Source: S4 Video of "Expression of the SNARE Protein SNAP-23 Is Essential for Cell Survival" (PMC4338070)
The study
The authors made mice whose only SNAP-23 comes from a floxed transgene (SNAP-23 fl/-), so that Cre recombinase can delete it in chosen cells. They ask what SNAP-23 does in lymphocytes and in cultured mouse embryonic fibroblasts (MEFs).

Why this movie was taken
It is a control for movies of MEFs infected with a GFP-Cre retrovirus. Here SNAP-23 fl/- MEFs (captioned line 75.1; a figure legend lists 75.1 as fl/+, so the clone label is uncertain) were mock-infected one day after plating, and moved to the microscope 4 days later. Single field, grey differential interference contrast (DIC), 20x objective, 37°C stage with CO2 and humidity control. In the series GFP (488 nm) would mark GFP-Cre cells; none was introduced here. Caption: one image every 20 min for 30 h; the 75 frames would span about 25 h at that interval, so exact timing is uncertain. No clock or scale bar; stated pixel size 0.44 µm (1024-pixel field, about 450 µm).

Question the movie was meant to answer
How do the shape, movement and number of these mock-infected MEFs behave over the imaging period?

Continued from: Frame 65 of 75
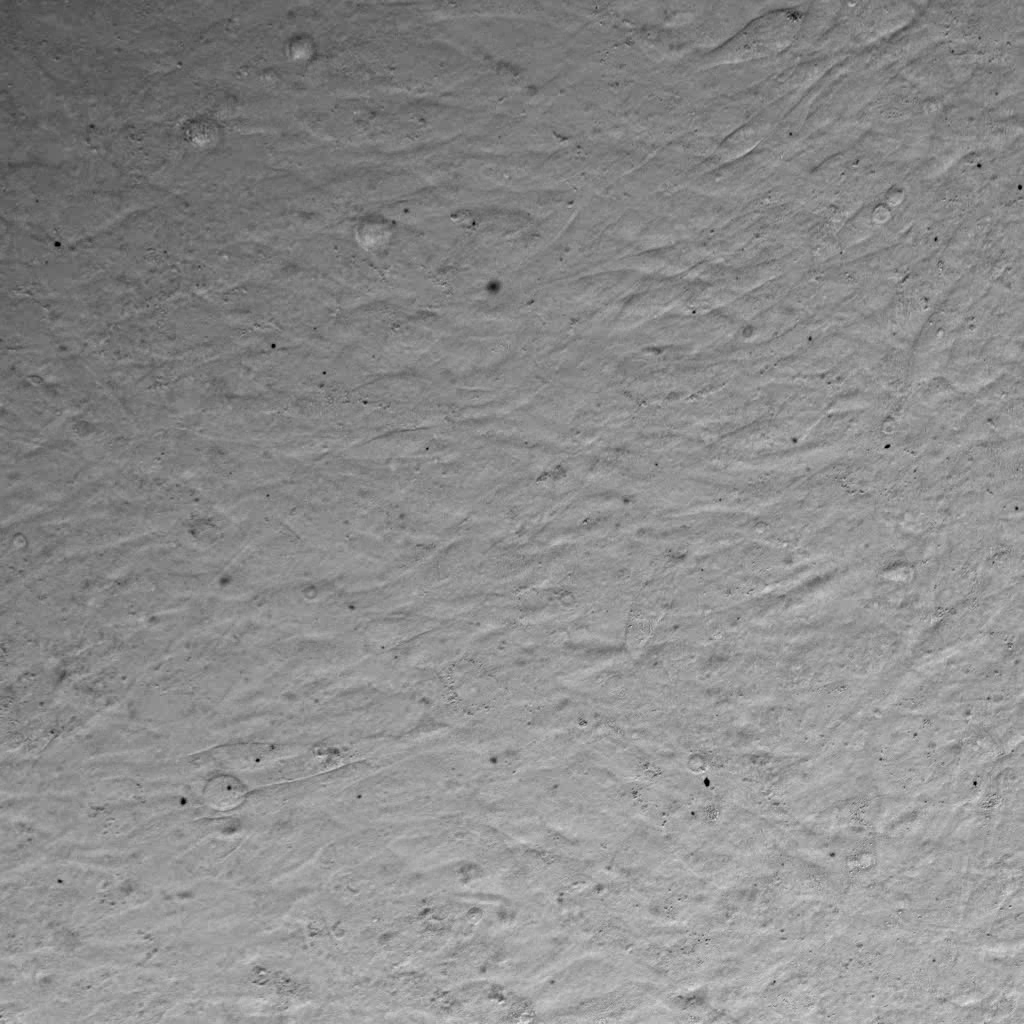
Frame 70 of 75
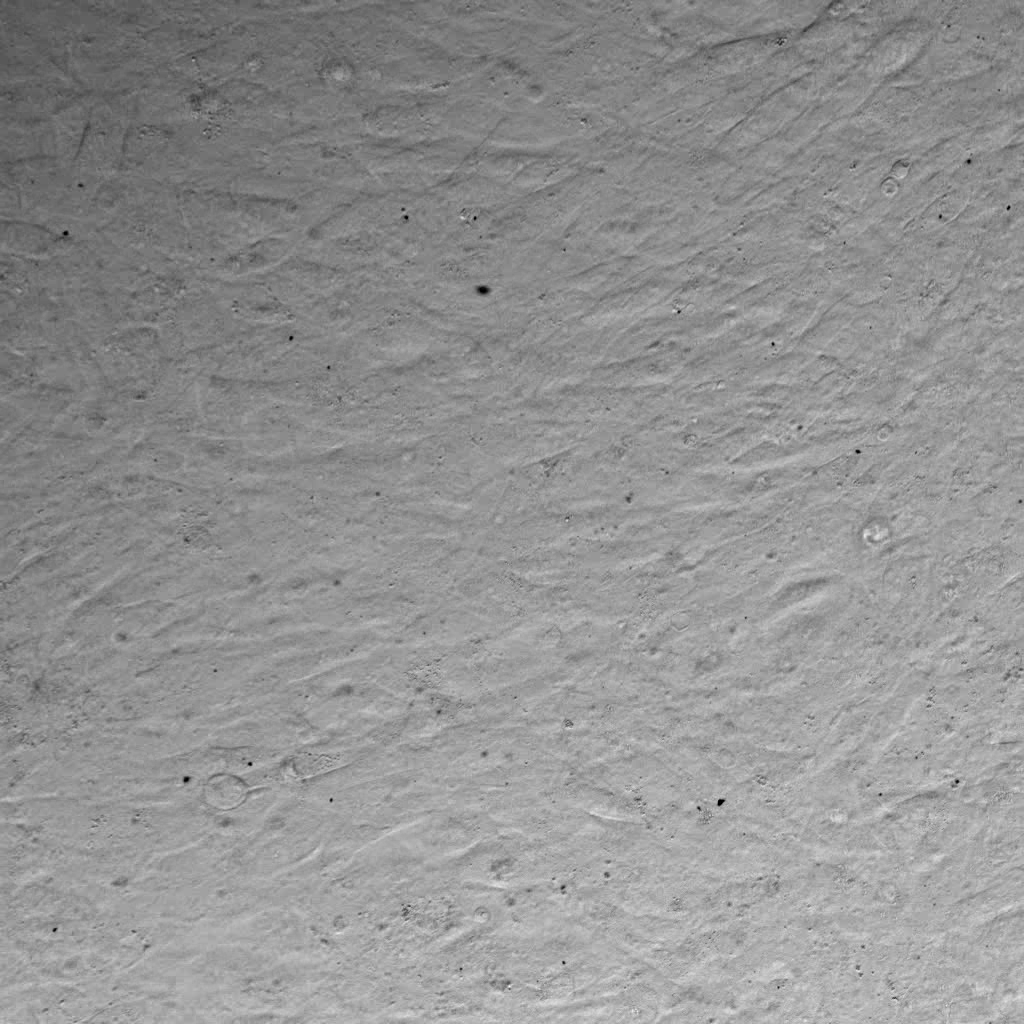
The wave of rounding and breakdown keeps subsiding, with only occasional fibroblasts still joining it over roughly an hour and a half to two hours. The large body at the upper left is lost within one interval, and its granular neighbour breaks into scattered granules by the next frame, as expected if the membranes of dying cells fail. The smooth body near the top lasts longer but shrinks and becomes granular. At the right, a small pale lobe gradually becomes a compact, granular sphere, so rounding has not stopped completely.

The lower-left sphere keeps its smooth rim, clear interior and thin connection to the spindle-shaped cell beside it, whose outline now encloses the granules left where the long-lived sphere collapsed. The sphere is probably a fluid-filled membrane blister on an injured or dying cell. Spread neighbours still slide and reshape within a closed sheet. No daughter pairs appear, so the missing bodies have probably ruptured, detached or been engulfed; I cannot tell which.

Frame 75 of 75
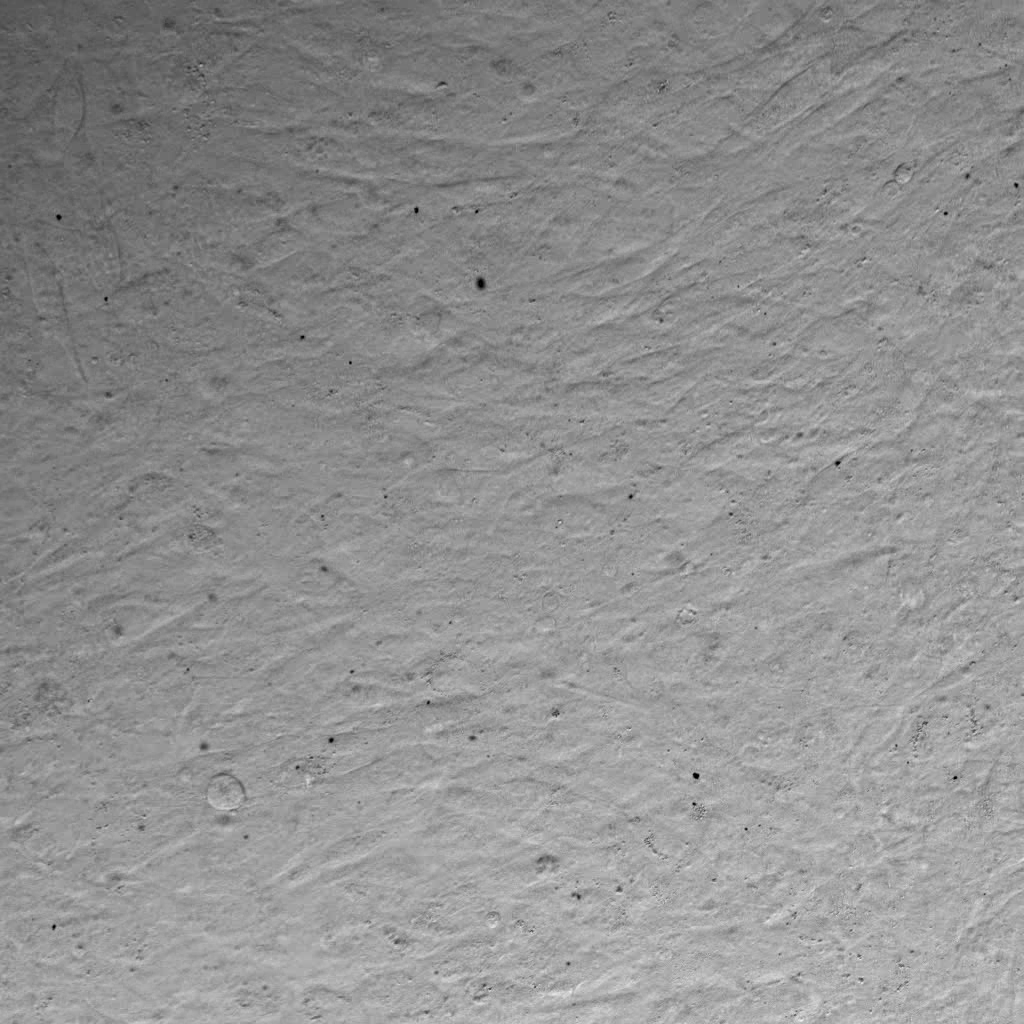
The fibroblast sheet ends the movie closed, with rounding and breakdown nearly over. During this last hour and a half or so, the granular sphere at the right shifts, turns pale, briefly looks brighter and fades to a faint patch, and the body near the top also ends as a weak outline. These fit failing membranes or detachment, with focus perhaps contributing. One small granular body appears right of centre late on, so stress or death has not stopped entirely.

At the lower left, the spindle-shaped cell loses its outline and leaves scattered granules, while the smooth sphere beside it keeps its rim after their connection disappears. The sphere is probably a blister that pinched off a dying cell and kept its membrane sealed.

Without Cre, these MEFs mostly stay spread, aligned and mobile. A transient minority is lost, with no clear division, though faint borders prevent a net count.

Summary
These fibroblasts hold a thin, closed sheet, probably through adhesion and actomyosin tension, while neighbours slide, reshape and probably cover scattered losses. Times assume 20-minute intervals; the captioned 30 h would stretch them by about a fifth. At the start, nearly all cells are spread and already lie along stream axes that barely turn afterwards; the ridges become clearer by about 6 h (frame 18), partly through a slow focus drift shared with a sister field. From about 5 h (frame 16) single cells erupt in blebs and round up. Bodies number about a dozen by 9 h (frame 28) and reach about twenty-five by 11-12 h (frames 34 to 38). They stay near that number until about 16 h (frame 50) as losses and arrivals balance. Many bleb, condense, stand for hours and then abruptly pale or break into granules, which fits apoptosis followed by membrane failure. By about 21 h (frame 65) only four large bodies remain, and by about 25 h (frame 75) little beyond one smooth blister and a few small bodies. The surrounding cells keep rearranging and no holes open. SNAP-23, expected here without Cre, could support adhesion and survival through membrane delivery, but the movie does not measure it.

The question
The movie answers partly. Most mock-infected MEFs stay flat, elongated and mobile: the sheet is closed in frames 1 and 75, and its streams are visible in frames 18, 48 and 65. A scattered minority blebs and rounds: it rises between about frames 16 and 34, stays on a plateau until about frame 50 and has largely disappeared by frame 75. The other mock-infected field (S3 Video) also stays a closed sheet, with only a few standing bodies throughout, so this wave is not a constant feature of mock infection. In a GFP-Cre field of the same line (S1 Video), by contrast, cells are clumped, often rounded and separated by bare ground from the start. Cell number is not answered well, because borders are too faint to count and I identified no clear division. Population loss looks limited, but a small net change could be missed. Unmeasured SNAP-23 and the uncertain clone label limit the movie's value as a control.

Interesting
1. Rounding comes as a wave rather than a steady trickle. A passing stress, such as a medium or temperature change, might kill vulnerable cells, which then persist until their membranes fail. Focus alone is unlikely to explain it: the sister field's ridge contrast rises and then eases at similar times without such a wave, and single cells transform in place. I am fairly sure of the rise, plateau and fall, but not the cause; mitotic rounding could contribute. Caspase-3/7 and propidium iodide reporters, a histone marker and unilluminated control wells would separate these.

2. Dying bodies stand for hours and then vanish without leaving gaps. One lower-left cell blebs near frame 34 and collapses only at frame 65, about ten hours later. Neighbours may spread beneath such bodies or engulf remnants, or the bodies may sit on top of the sheet. The delay and the lack of visible gaps are likely real; the mechanism is a guess. Membrane-labelled cells mixed with unlabelled ones, pH-sensitive dyes and z-stacks would show it.

3. A smooth, clear sphere at the lower left forms from a faint oval around frame 60 and persists to frame 75, outlasting the connected spindle-shaped cell's visible outline. It could be a resealed blister. Its persistence is clear, its origin only moderately so. Membrane and DNA dyes plus a dye-exclusion test would tell.

